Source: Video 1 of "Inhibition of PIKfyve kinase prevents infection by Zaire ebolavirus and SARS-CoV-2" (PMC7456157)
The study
The authors infect cultured cells with vesicular stomatitis virus (VSV), or VSV chimeras carrying other viruses' envelope proteins, and test how small-molecule inhibitors of the endosomal lipid kinase PIKfyve affect virus traffic, entry and infection.

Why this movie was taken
It follows VSV with its own envelope protein in live human astroglial SVG-A cells, gene-edited so that Rab5c, an early endosome protein, carries TagRFP (red). The viral matrix protein is fused to eGFP (MeGFP, green), so virus particles are green spots. Both panels have cycloheximide (CHX), which blocks new protein synthesis, so green comes only from incoming virus; the authors score entry by whether MeGFP appears at the nuclear margin. Left: no Apilimod. Right: 5 µM Apilimod, a PIKfyve inhibitor. MOI 4; spinning disc confocal about 3-4 h after infection, one image every 3 s for 3 min. The legend says each frame is a maximum projection of four sections 0.25 µm apart (the methods mention a single plane). No clock or scale bar is visible in the frames supplied.

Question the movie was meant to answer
Where are the virus signal and the Rab5c endosomes in cells with and without Apilimod, how do they look and move, and does the drug affect entry of this virus?

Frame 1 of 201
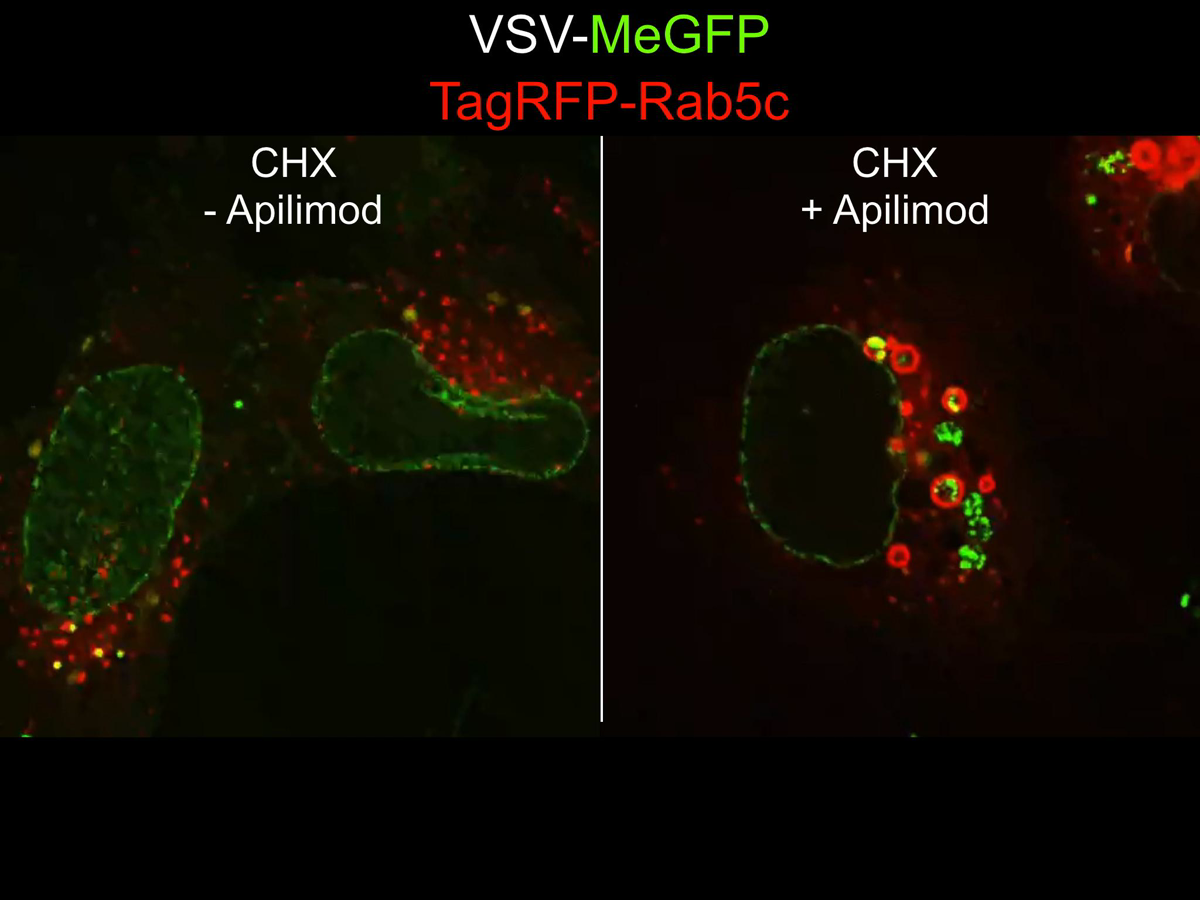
VSV normally enters by clathrin-mediated endocytosis. Acid in endosomes then triggers its G protein to fuse the viral and endosomal membranes, releasing the genome. In other cells most matrix protein, M, then stays on endosomal membranes, and only a small fraction reaches the nuclear envelope, where nuclear pores lie (PMC2904772). MeGFP at the nuclear margin therefore reports entry, and with cycloheximide present it must come from incoming particles. PIKfyve makes PI(3,5)P2 from PI3P, a lipid endosomes need to mature, recycle membrane and control their size. The experiment asks whether VSV needs that step.

Some virus has already entered under both conditions. Without Apilimod, MeGFP outlines both nuclei and also lies within or over them, while Rab5c marks many small perinuclear endosomes, only a few of which overlap virus signal. With Apilimod, the central cell's nucleus also has a clear MeGFP rim, and the partly visible neighbour's nucleus a fainter one, so the drug has not abolished fusion. The endosomes are nevertheless transformed: Rab5c encircles swollen vacuoles, as expected when PIKfyve is blocked, and several hold virus spots in their lumen or against their membrane. Round gaps in the cytoplasmic Rab5c haze, without virus, look like further vacuoles that carry no Rab5c. Other virus clusters also have no Rab5c around them and probably sit in Rab5c-negative compartments. The perinuclear virus signal could be delayed or surplus particles, particles unable to fuse, or M left on membranes after fusion. One frame cannot separate these or compare entry efficiency.

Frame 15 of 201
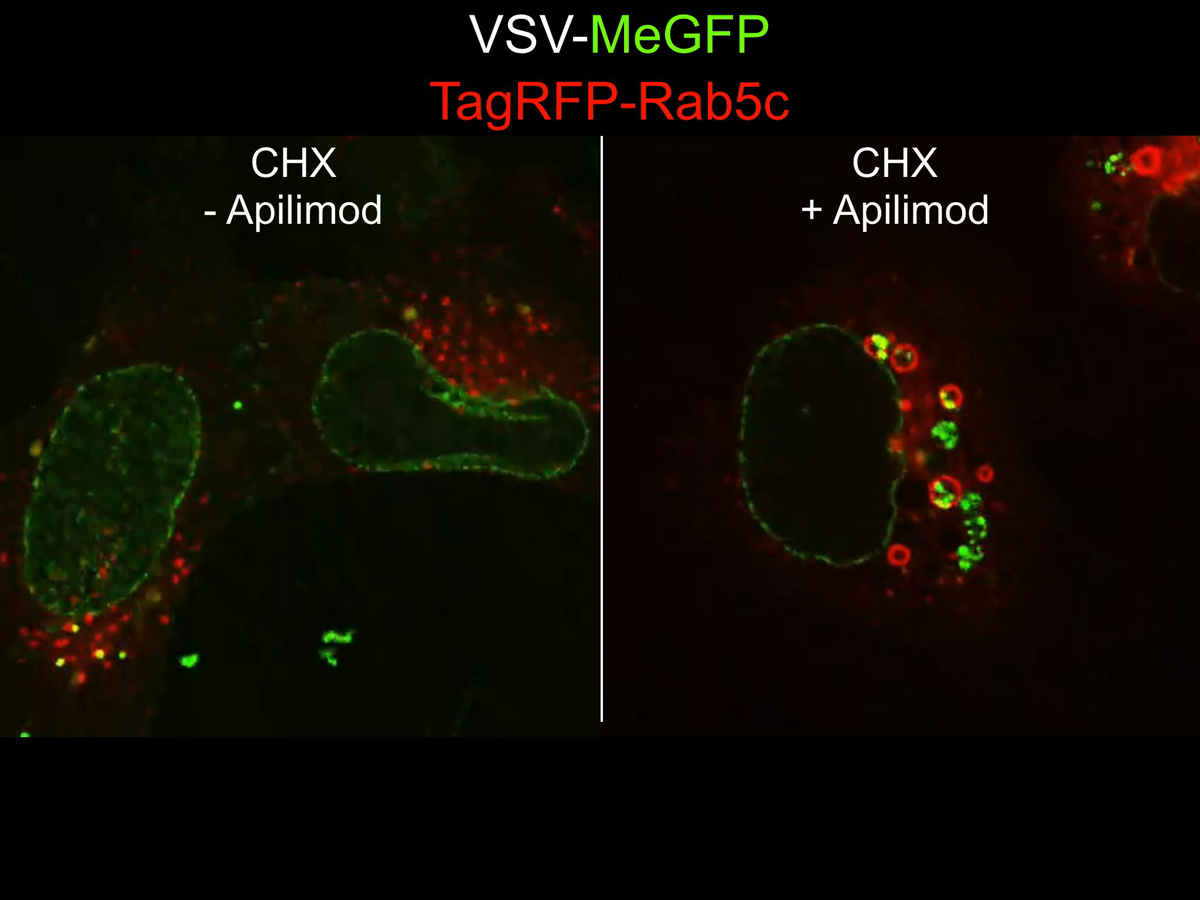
Over these few seconds, virus particles behave in two ways. Beside the untreated cells, bright MeGFP spots appear, jump and vanish across an area with almost no cell signal. These are probably uninternalized virions or small clumps diffusing in the medium, too fast for motor transport. Their pairs and trios may be one particle caught at different places in successive sections of the projection, so they should not be counted. In contrast, the spot between the two nuclei stays put, as expected for virus bound to or inside a cell.

With Apilimod, the particles shuffle from image to image, yet each group stays together, both inside the Rab5c-ringed vacuoles and in the clusters without Rab5c. This suggests whole particles drifting in a fluid lumen, and it strengthens the idea that the Rab5c-negative clusters are also membrane-enclosed. The swollen vacuoles near the central nucleus barely move. No nuclear rim visibly brightens, so entry recorded there largely predates this interval.

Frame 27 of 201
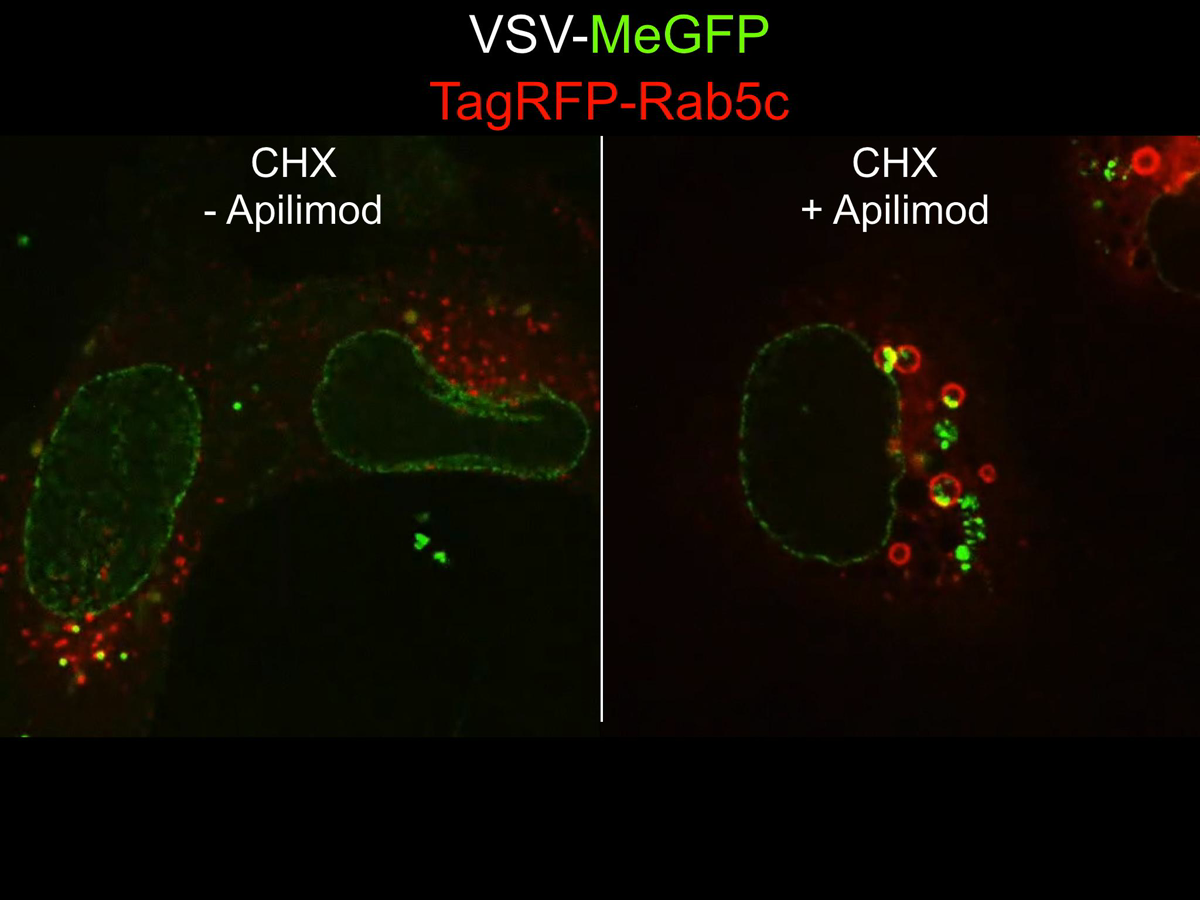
With Apilimod, the swollen Rab5c endosomes still move and make contact. The virus-filled vacuole at the upper edge of the central nucleus shifts stepwise by about its own radius until it abuts its neighbour, so "barely move" no longer holds for this one. Rab5 effectors are known to tether early endosomes before fusion, so this may be docking, but chance contact is equally possible and the two have not visibly merged. In the vacuoles below, the virus spots change position while the Rab5c ring stays nearly fixed, which again fits loose particles in a fluid lumen.

In the untreated cells, the few virus spots overlapping Rab5c beside the left nucleus stay together throughout, supporting real residence in small endosomes rather than chance overlap. Free virions also flash past above the cells, but none visibly stays bound. No nuclear rim clearly gains MeGFP, so these seconds show no new entry.

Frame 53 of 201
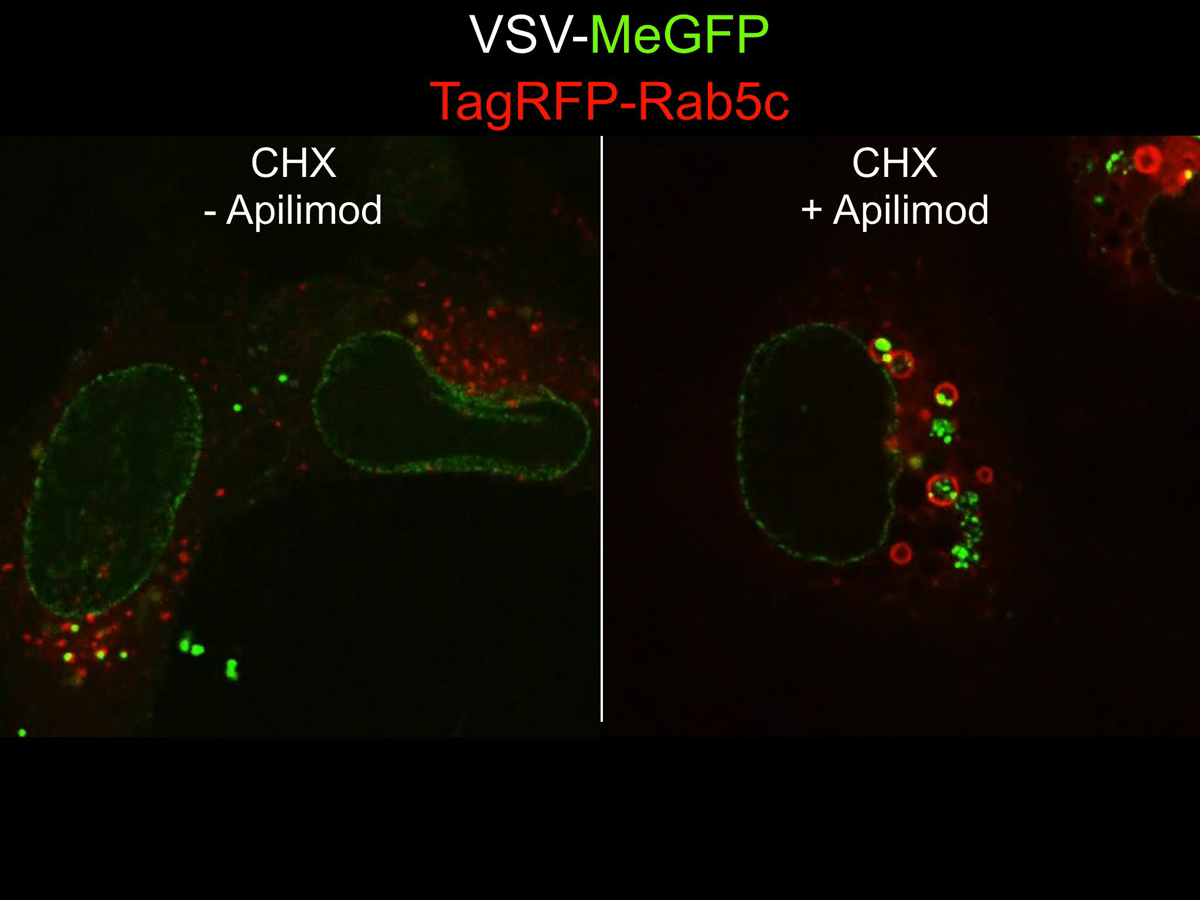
With Apilimod, the two swollen endosomes at the upper edge of the central nucleus stay in contact and swivel around each other, without merging. Contact lasting about 15 successive images, roughly 25 to 45 s, while both move makes docking more plausible than a chance touch. Mechanical crowding remains possible, and touching membranes evidently do not quickly coalesce. In the largest Rab5c-ringed vacuole, virus that lay against the membrane is now scattered across the lumen, and the compact clump in the lowest Rab5c-negative group has loosened into separate spots. So these particles are not firmly fixed to the membrane or to each other.

In the untreated cells, Rab5c endosomes stay small, and those carrying virus beside the left nucleus barely move. Another virus spot appears between the nuclei. It is compact, unlike the smeared free virions, so it may be briefly cell-bound or in a vesicle that moved into focus. No nuclear rim gains MeGFP under either condition.

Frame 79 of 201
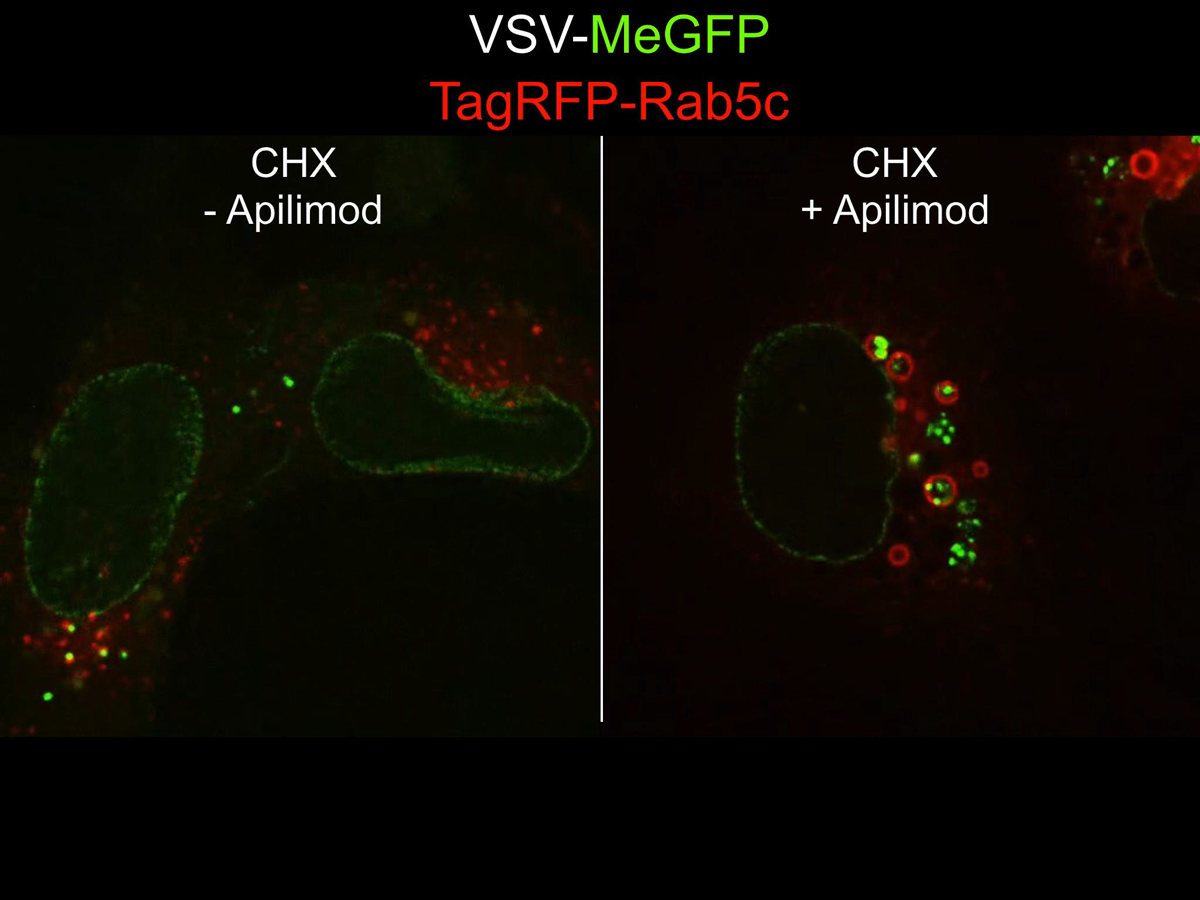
With Apilimod, the two swollen endosomes at the upper edge of the central nucleus let go of each other. They stay in contact for the first half of the interval, then move apart within a few images, leaving a clear gap between two complete Rab5c rings. Their contact was therefore reversible: tethering without fusion, or simple crowding. The virus spot that lay at their junction leaves with its own vacuole and rejoins the larger spot there instead of passing to the neighbour, so there is no sign of content mixing. In the next vacuole, virus pressed against the lower membrane breaks up, sweeps past the opposite side and ends near the middle. Such reversible contact fits intact particles drifting in fluid, and fits less well M left on the membrane after fusion, though it cannot show whether the particles are still able to fuse.

In the untreated cells, the newer spot between the nuclei persists with only small wandering, so it now looks cell-associated rather than briefly bound. Below the left nucleus, another spot lingers and drifts slowly, apart from Rab5c; it is probably caught at the cell surface. No nuclear rim gains MeGFP in either condition.

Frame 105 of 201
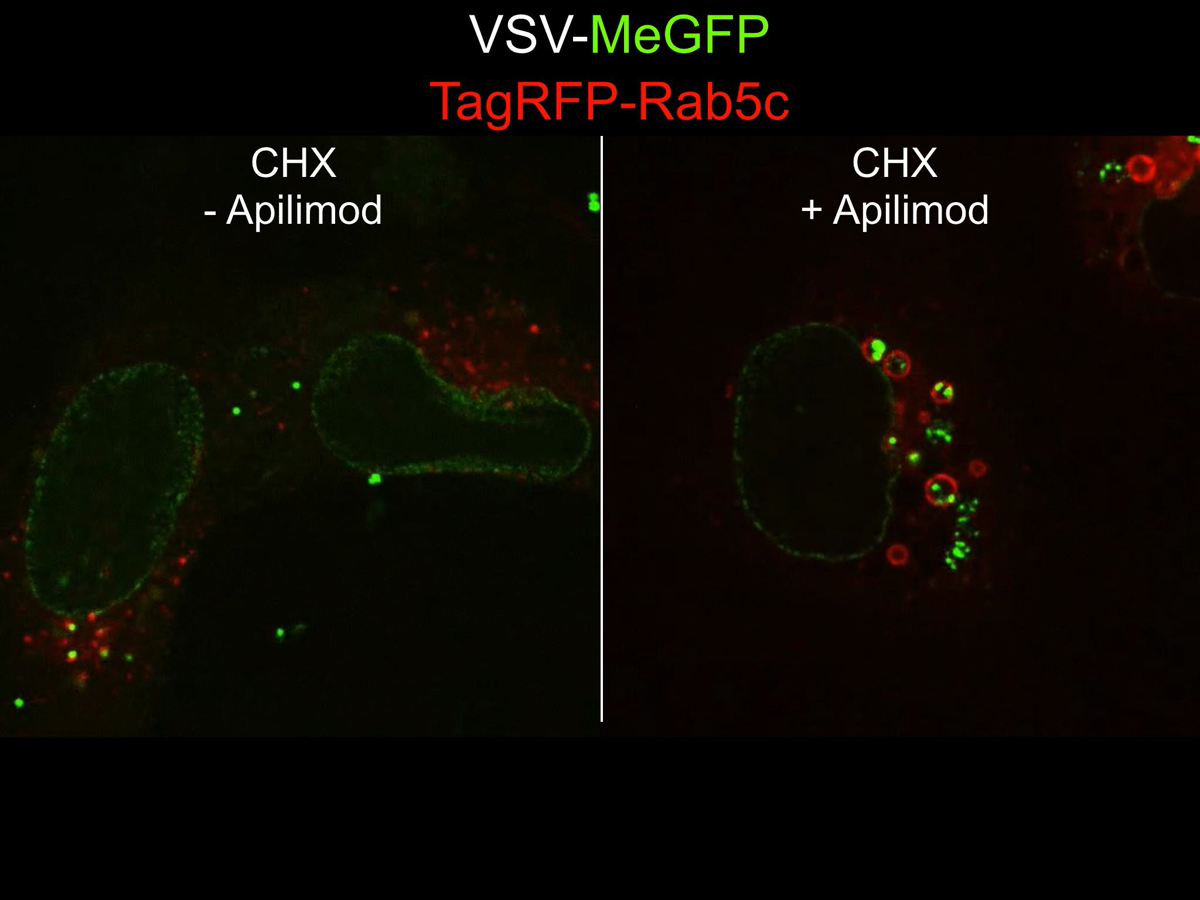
With Apilimod, the cell holds incoming virus in separate compartments that do not mix. The two swollen endosomes at the upper nuclear edge stay apart for most of the interval, separated at their widest by about the smaller one's radius. They then draw close again until their Rab5c rings almost meet, each keeping its own contents, so any tether between them is loose or gone. Farther down, the upper Rab5c-negative groups become dimmer and sparser, and one briefly opens into a ring of dots around a dark centre, as particles lining a rounded, membrane-bound lumen would. A compact virus spot also appears abruptly within a small Rab5c-labelled endosome at the nuclear margin and stays there while a neighbouring spot sharpens. It looks like a whole particle that came into focus, not released M spreading along the rim.

In the untreated cells, both spots between the nuclei persist, while the spot below the left nucleus wanders, then moves away from the endosomes, so any surface attachment is loose. The virion now touching the right nucleus's lower outline has only just arrived and is probably floating past. No nuclear rim clearly gains MeGFP.

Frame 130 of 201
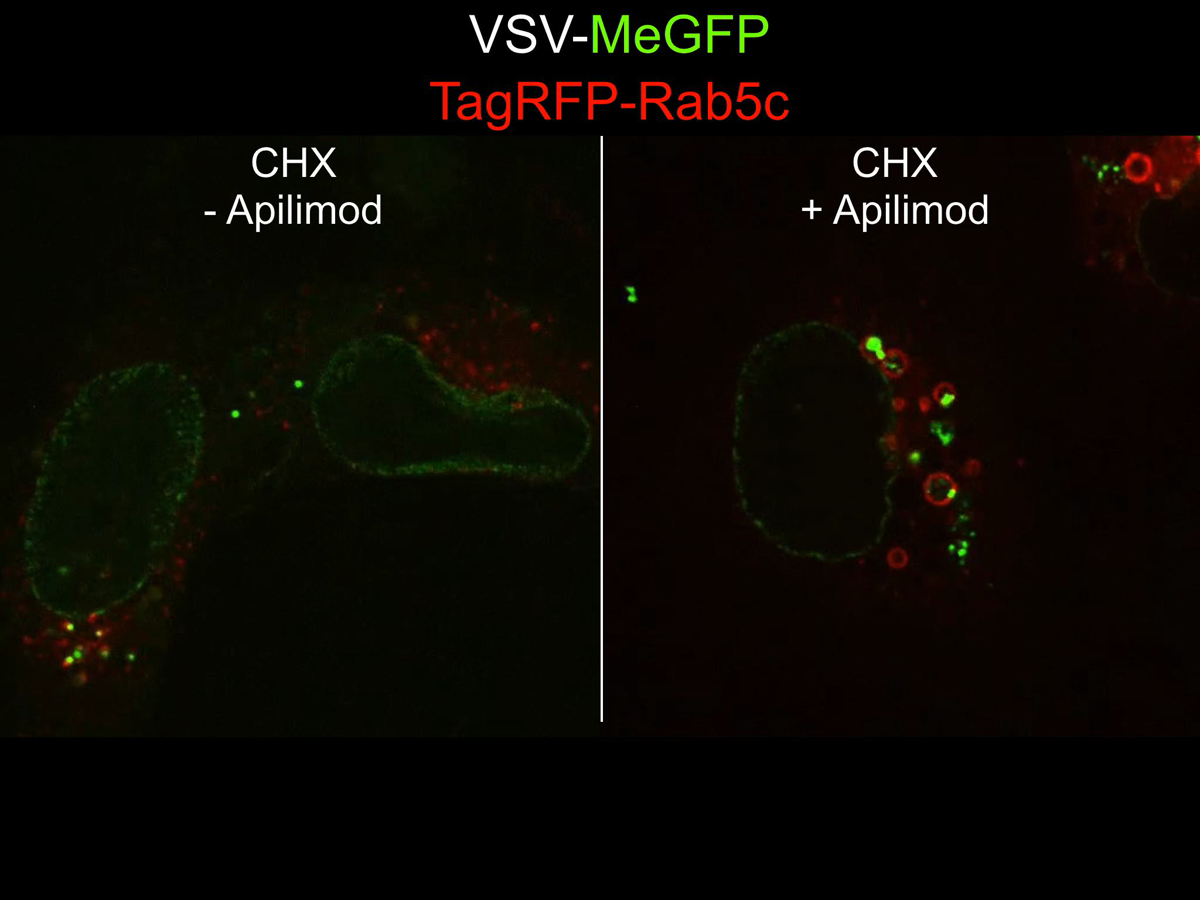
With Apilimod, the two swollen endosomes at the upper nuclear edge come back together. They part slightly, then approach until their Rab5c rings meet again at the end of the interval, and a virus spot in the smaller one moves to the side facing its neighbour. The rings remain distinct, so this is renewed contact, not yet fusion. The compact virus spot in the small endosome at the nuclear margin lengthens, shifts toward the nucleus and disappears within a few images. Viral fusion would disperse its M, but the neighbouring rim does not brighten and the Rab5c patch there also shifts, so movement out of focus is at least as likely. The upper Rab5c-negative virus groups keep dimming while bright spots remain in the lowest one, probably because the upper groups are leaving focus as well as bleaching.

In the untreated cells, the spot that wandered below the left nucleus, or one like it, moves in among the small Rab5c endosomes and settles next to one that carries virus. It gains no Rab5c of its own, so it may be held at the cell surface or inside another vesicle. The virion at the right nucleus's lower outline drifts off within seconds, confirming it was unbound. Both spots between the nuclei remain. Neither condition shows new MeGFP gain at a nuclear rim.

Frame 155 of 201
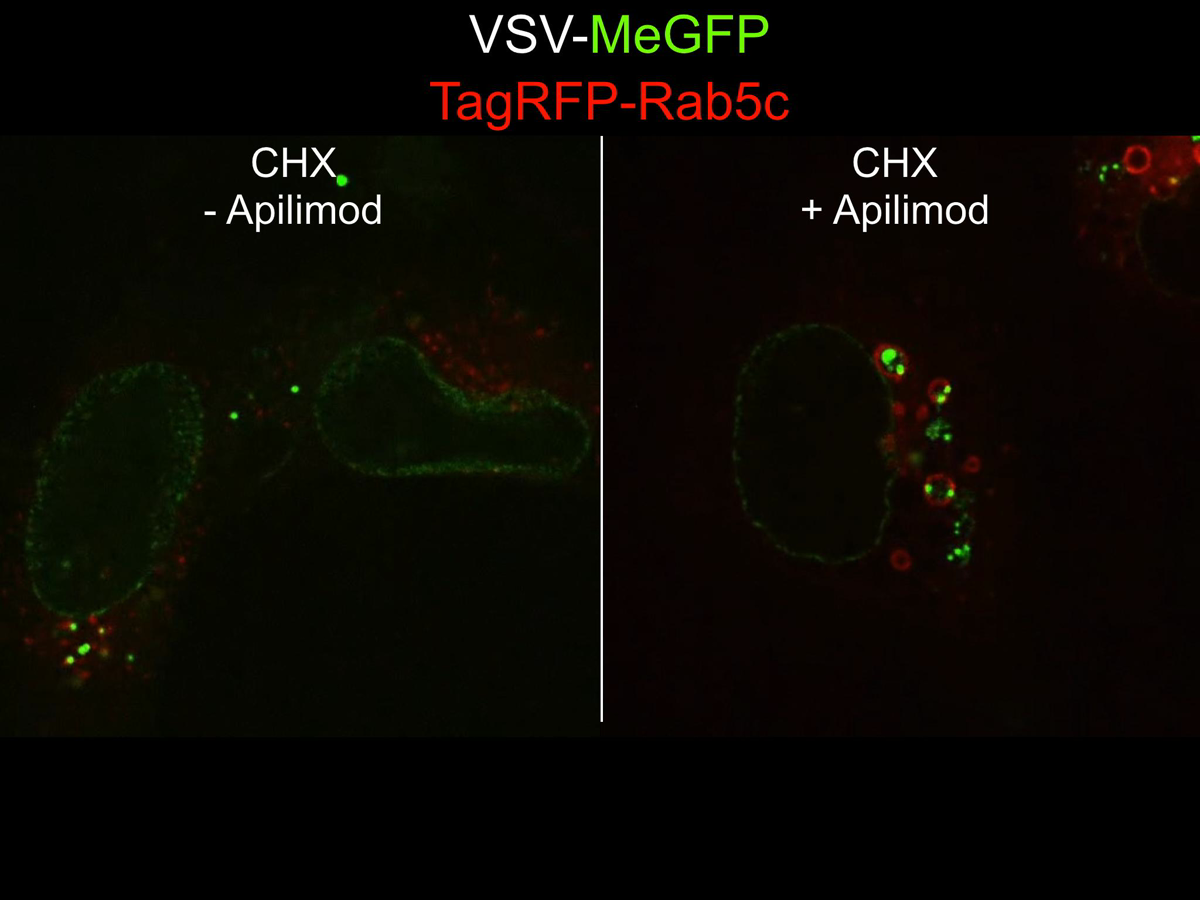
With Apilimod, the two swollen endosomes at the upper nuclear edge fuse, about eight images after they came back together. Virus first collects at their junction and stretches across it, as if a neck had opened. By the next image the wall between them is gone, and one elongated Rab5c ring holds the large virus clump from the smaller vacuole together with the small spots from the larger one. Over the following images this ring shortens toward a circle, as a newly merged membrane would. One vacuole sliding over the other in the projection would not readily explain the lost wall, the shared contents and the rounding together, so homotypic fusion is the best reading. Early endosomes are known to tether and fuse through Rab5 effectors such as EEA1 (PMC7194439), and such mergers may help enlarge these vacuoles when PIKfyve is blocked.

The virus spots stay compact after the merger, so endosomes joining each other is not evidence of viral membrane fusion. Near the nuclear margin, another virus spot blurs in place, probably leaving focus.

In the untreated cells, the newly settled spot keeps its place beside a virus-carrying Rab5c endosome without acquiring Rab5c, and both spots between the nuclei persist. No nuclear rim visibly gains MeGFP in either condition.

